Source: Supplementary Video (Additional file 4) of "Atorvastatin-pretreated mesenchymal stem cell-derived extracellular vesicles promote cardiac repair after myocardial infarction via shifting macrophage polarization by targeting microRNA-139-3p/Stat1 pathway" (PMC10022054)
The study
The authors collect extracellular vesicles (EVs) released by rat bone marrow mesenchymal stem cells, with or without atorvastatin pretreatment of those cells (1 μmol/L, 24 h). They test what the EVs do to cultured macrophages and to rat hearts after coronary artery ligation.

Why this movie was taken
It is part of the basic look at how EVs and macrophages interact in culture. The cells are rat bone marrow-derived macrophages, grown from marrow with macrophage colony stimulating factor for six days. They are incubated with EVs from atorvastatin-pretreated stem cells, labelled with the dye PKH26. Imaging is on an Opera Phenix high-content screening system. Single panel: cells in grey (apparently transmitted light), with an orange overlay that is presumably the PKH26 signal; the colours are not explained. The file has 19 frames. The EV dose, frame interval, total duration and scale are not given for this movie, and no clock or scale bar is visible in the frames seen.

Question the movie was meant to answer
Do the macrophages take up the labelled EVs, and if so, how does the label's amount and location change over time and from cell to cell?

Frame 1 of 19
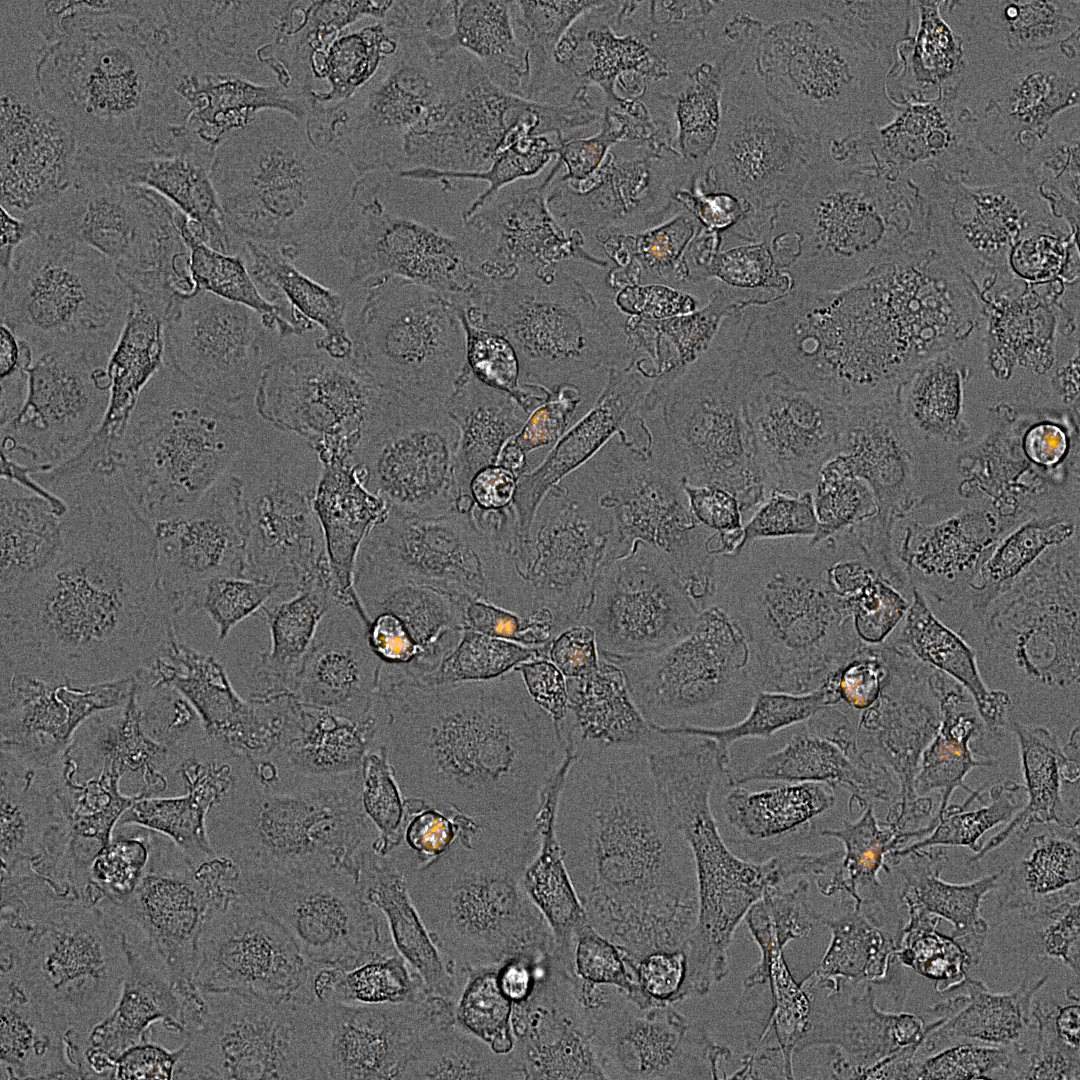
Macrophages grown from rat bone marrow carpet the dish, and this experiment asks whether they engulf vesicles shed by atorvastatin-pretreated stem cells. Macrophages are professional eaters: in other work they take up EVs by phagocytosis, macropinocytosis and receptor-mediated endocytosis, then carry them through endosomes toward lysosomes near the nucleus. PKH26 sits in the vesicle membrane, so it reports where the dye-bearing lipid goes, not whether EV cargo is delivered or active.

The population is mixed. Many cells are flattened, with a granule-rich centre and a thin, wide skirt of lamella; others are spindle-shaped or branched, and some are compact and rounded with ruffled edges. One very large, vacuole-filled cell may be a fused giant cell.

PKH26 already marks a minority of cells, so some uptake has probably preceded this frame, although without a dye-free control autofluorescence cannot be excluded. Within those cells the label lies in clumps and grains inside the cell body, as expected for endosomal compartments rather than an evenly stained surface. The brightest cells are mostly rounded or compact, while most flat cells show little. Compact cells may ingest more, but their thickness also concentrates signal, and some could be dying cells that trap dye.

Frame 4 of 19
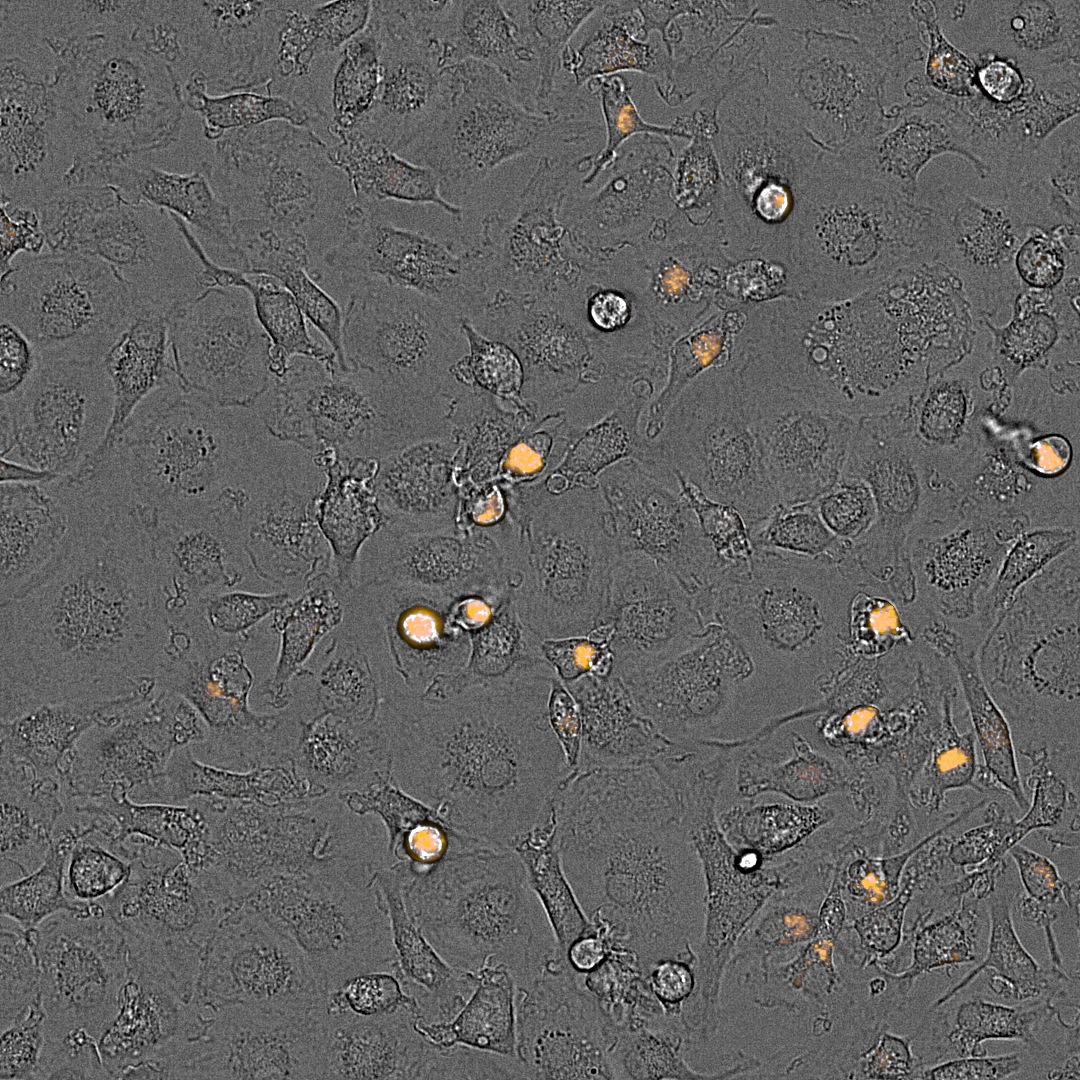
The active eaters keep accumulating dye faster than they lose it. Cells that already held PKH26 now hold much more, which fits continued EV uptake, although merging compartments and free dye could also concentrate the signal. In one compact, attached cell near the centre, scattered grains gathered over successive frames into a single bright clump inside the cell body. Endosomes are probably being carried toward the nucleus and fusing there, but no organelle marker confirms this.

Uptake is also recruiting new cells: a neighbouring spindle cell and a flat polygonal cell, both blank at first, now carry faint grains. Most widely spread macrophages and the giant cell still show little, so access to EVs alone probably does not set the difference. Several attached, non-rounded cells are now bright, so thickness and death cannot explain all the signal. Rounded cells are less reliable, since one dimmed and then brightened again, perhaps by moving through focus.

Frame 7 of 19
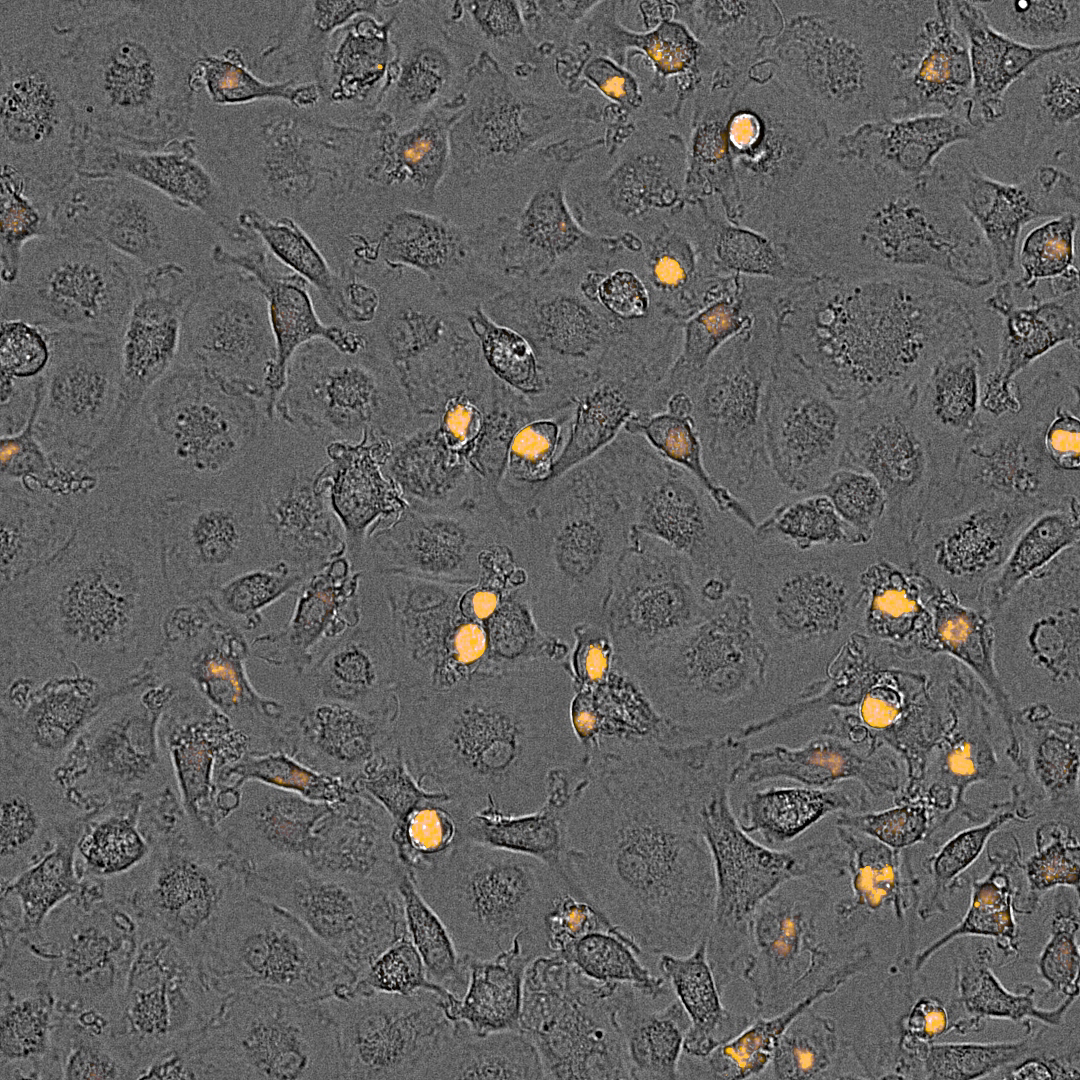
Uptake is spreading to more macrophages while earlier eaters keep packing their dye together. Several attached, elongated or polygonal cells that were blank or barely marked now carry PKH26 near their centres, which fits continuing EV capture and inward transport. The spindle cell beside the central compact macrophage repeats that neighbour's sequence: it rounds up as its sparse grains gather into one brighter spot. The faint polygonal cell brightens more gradually, so cells differ in pace as well as in onset.

Another lightly labelled spindle cell appears to round up briefly, then elongate and migrate with more dye inside. Rounding is therefore reversible in at least some cells, and need not mean death. The brightest clumps look saturated, so further loading there cannot be judged.

Most broad, flat cells and the giant cell remain nearly unlabelled, probably reflecting lower uptake, though thinly spread dye below the display threshold is also possible.

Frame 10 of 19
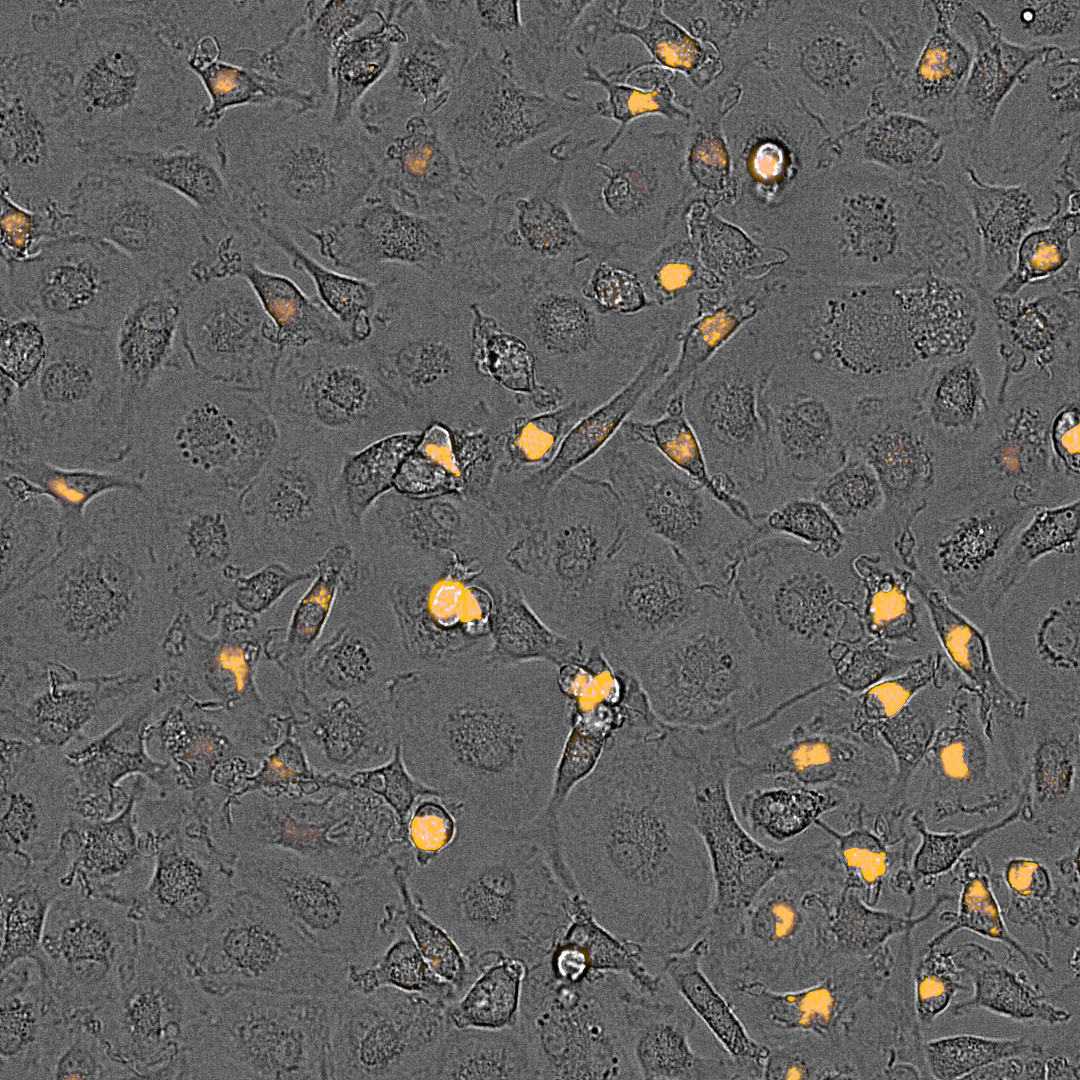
Loaded macrophages now re-spread while keeping their PKH26, so compact shape is often a passing state rather than a sign of death. A rounded, heavily labelled cell in the crowded lower group becomes polygonal, and a compact one near the top extends several arms.

Gathering also does not require rounding. A broad, attached cell beside that group turns a faint haze into a dense central patch, mostly within one frame, then enlarges it to about three times its starting signal. Another spread cell nearby condenses scattered grains into a crescent, probably endosomes and lysosomes collecting beside the nucleus. Its displayed label more than doubles while the cell stays almost in place, so new uptake probably adds to transport, although gathering faint dye above the display floor could contribute.

A blank spindle cell reaches out to a cluster of labelled cells, joins it, and afterwards shows faint grains. It may have taken dye-bearing material from those neighbours, or simply captured EVs from the medium. The giant cell rearranges its granules but stays essentially unlabelled, as do most broad cells.

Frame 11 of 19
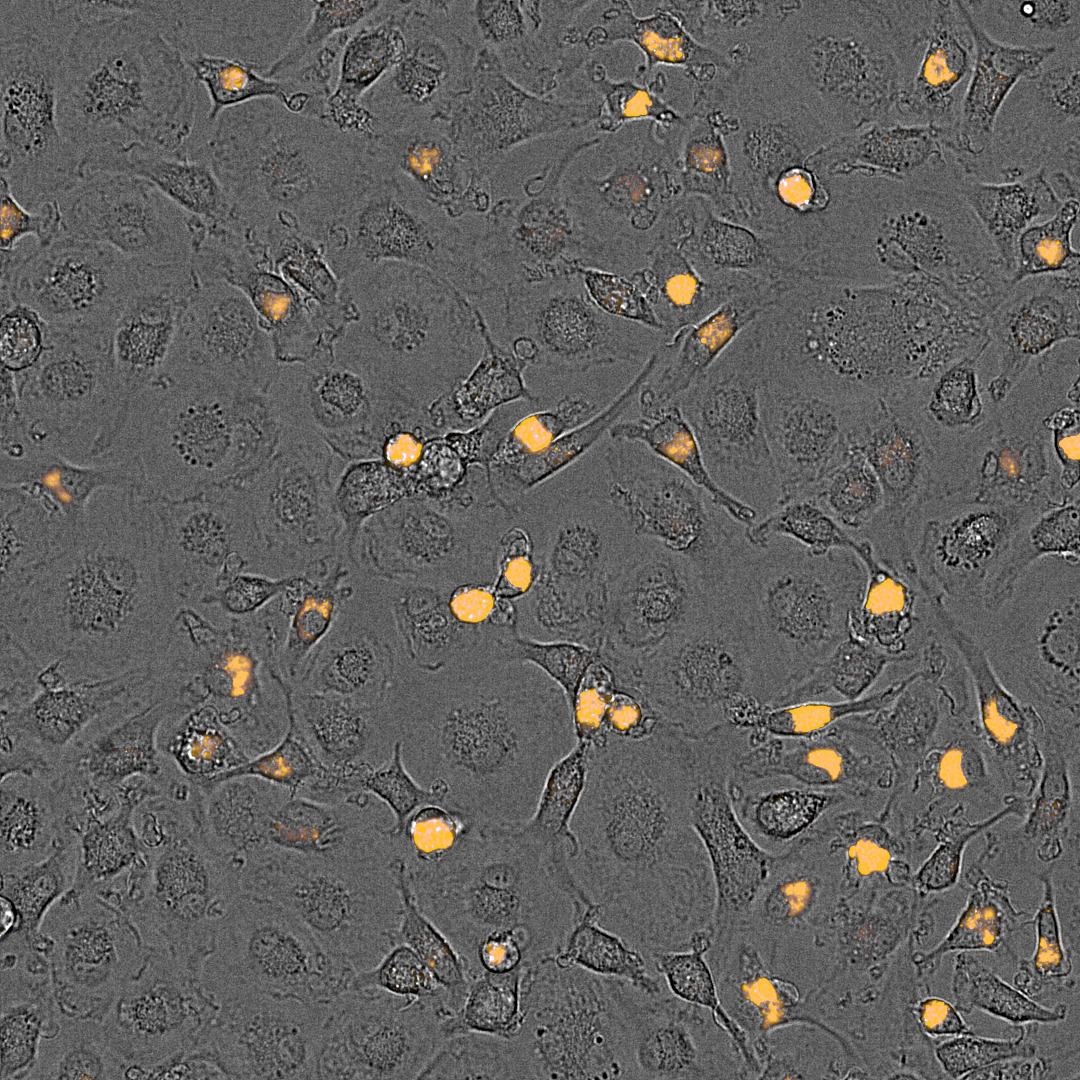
The loaded macrophages mostly rearrange over this interval, carrying their PKH26 store with them instead of visibly shedding it, while label across the field still rises by about 7% in area. In the crowded lower group, a compact polygonal cell stretches into a spindle with long processes and shifts sideways, its dense patch intact. A nearby elongated cell also moves along its axis with its label. The store therefore travels with the cell body, probably tethered near the nucleus by microtubules and dynein.

Two broad cells in that group sharpen their patches into crescents curving around a clear, rounded area, probably the nucleus. This strengthens the case for perinuclear endosomes and lysosomes, and compaction alone could produce it without new uptake.

Central clusters loosen into separate rounded cells that each hold dye, so their earlier brightness partly reflected overlapping neighbours. A rounded cell near the top looks fuller, but it also moved, so focus may contribute. Faint grains show in a few flat cells, while most, including the giant cell, remain nearly blank. The slow rise fits continued uptake alongside the rearrangement.

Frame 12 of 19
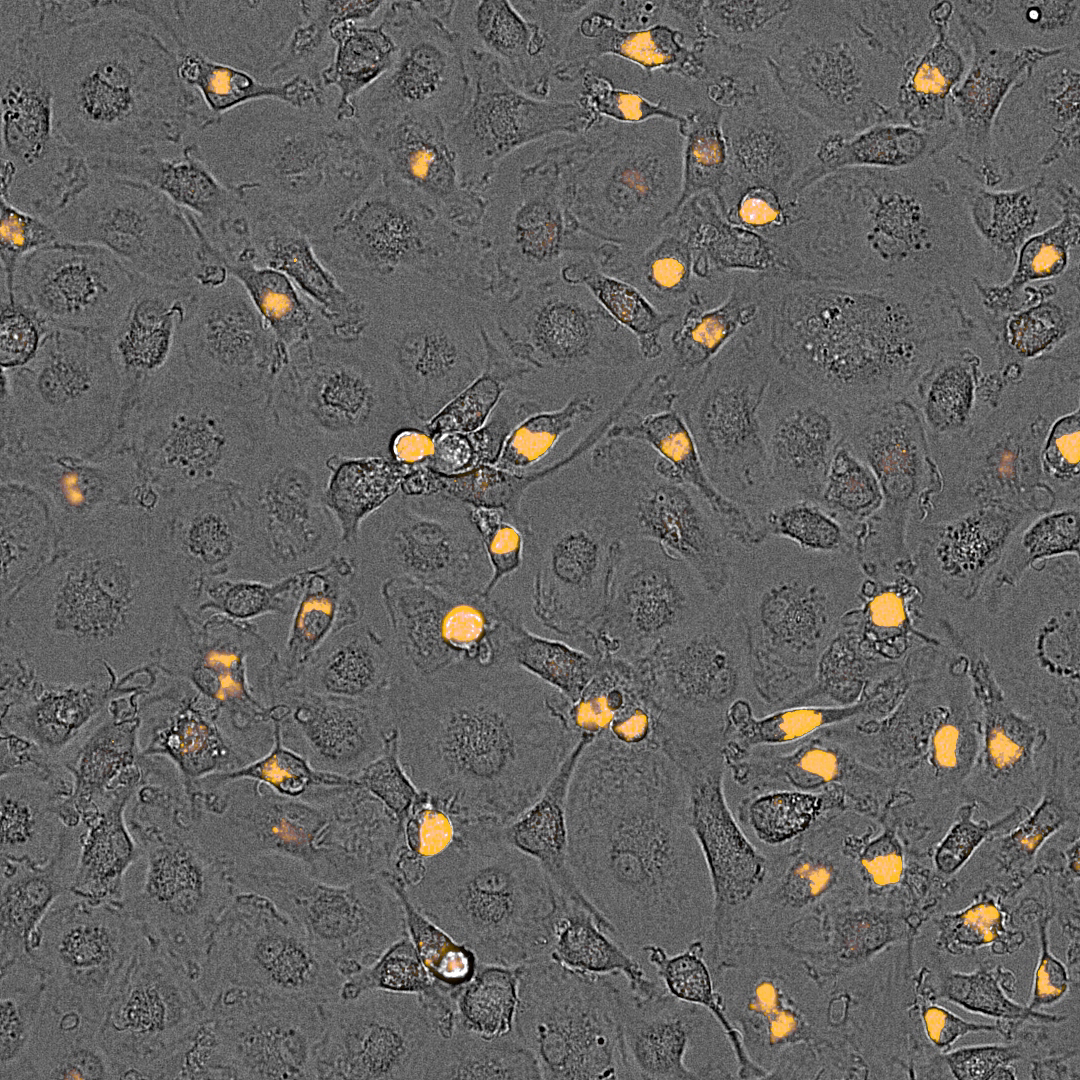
Loaded macrophages keep changing shape and partners, and this interval shows that the packed PKH26 store can also be drawn out. In the crowded lower group, a lumpy cell flattens and its single patch stretches into two lobes joined by a narrow neck, probably endosomes and lysosomes spreading apart as the cell thins. No label visibly leaves it. A cell to its right does the reverse, gathering separate patches into one mass.

The central pair separates: one cell stretches out with a thin tail while its partner becomes a smooth sphere, and both keep their dye. Below them, a faintly grained spindle cell pulls its body away from a labelled cluster but stays connected by a long process, a possible route for exchange, although no transfer is visible.

A branched cell at left fills its grainy centre more brightly, and a dark oval cell among heavily labelled neighbours shows its first clear grain, consistent with slow, continuing uptake. A small labelled round cell, now strongly refractile, lies against a spindle cell. It may be dying or being engulfed, but overlap is equally possible.

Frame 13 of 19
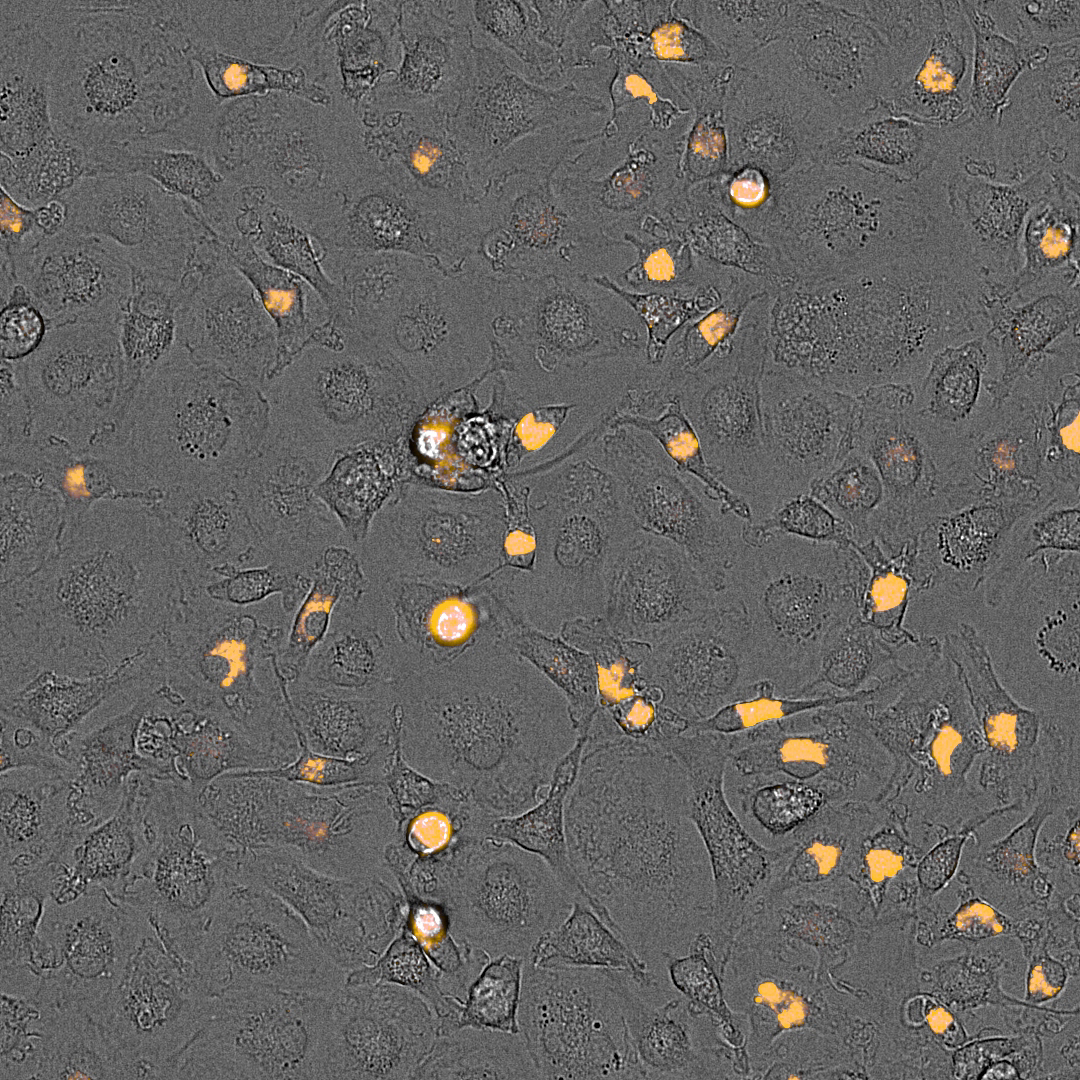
Rounding and re-spreading run side by side in this interval, and the PKH26 store changes shape with its cell. Several heavily labelled cells round up: the smooth sphere of the lower central pair, the labelled cell below it and one near the top become more spherical and refractile, with a blurred rim of dye that suggests they rise above the focal plane. In the other direction, a rounded cell in the cluster beside that sphere flattens and its compact clump becomes an irregular patch with stray grains. The two lobes in the flattened cell of the lower group broaden their junction, so their separation was a reversible rearrangement, not breakdown of the store. Other broad cells draw their label into curves or bars beside a clear, probably nuclear, area.

A grainy, branched cell at left flattens and dims, so its earlier brightening may partly have reflected thickness rather than uptake. A flat cell below the central cluster shows its first bright grain, consistent with fresh capture. Label across the field barely changes.

Within that cluster, the labelled sphere turns strongly refractile, with diffuse dye around it and a flat, grain-bearing cell beneath. It may be lifting off or dying, but defocus prevents telling whether dye is passing to neighbours.

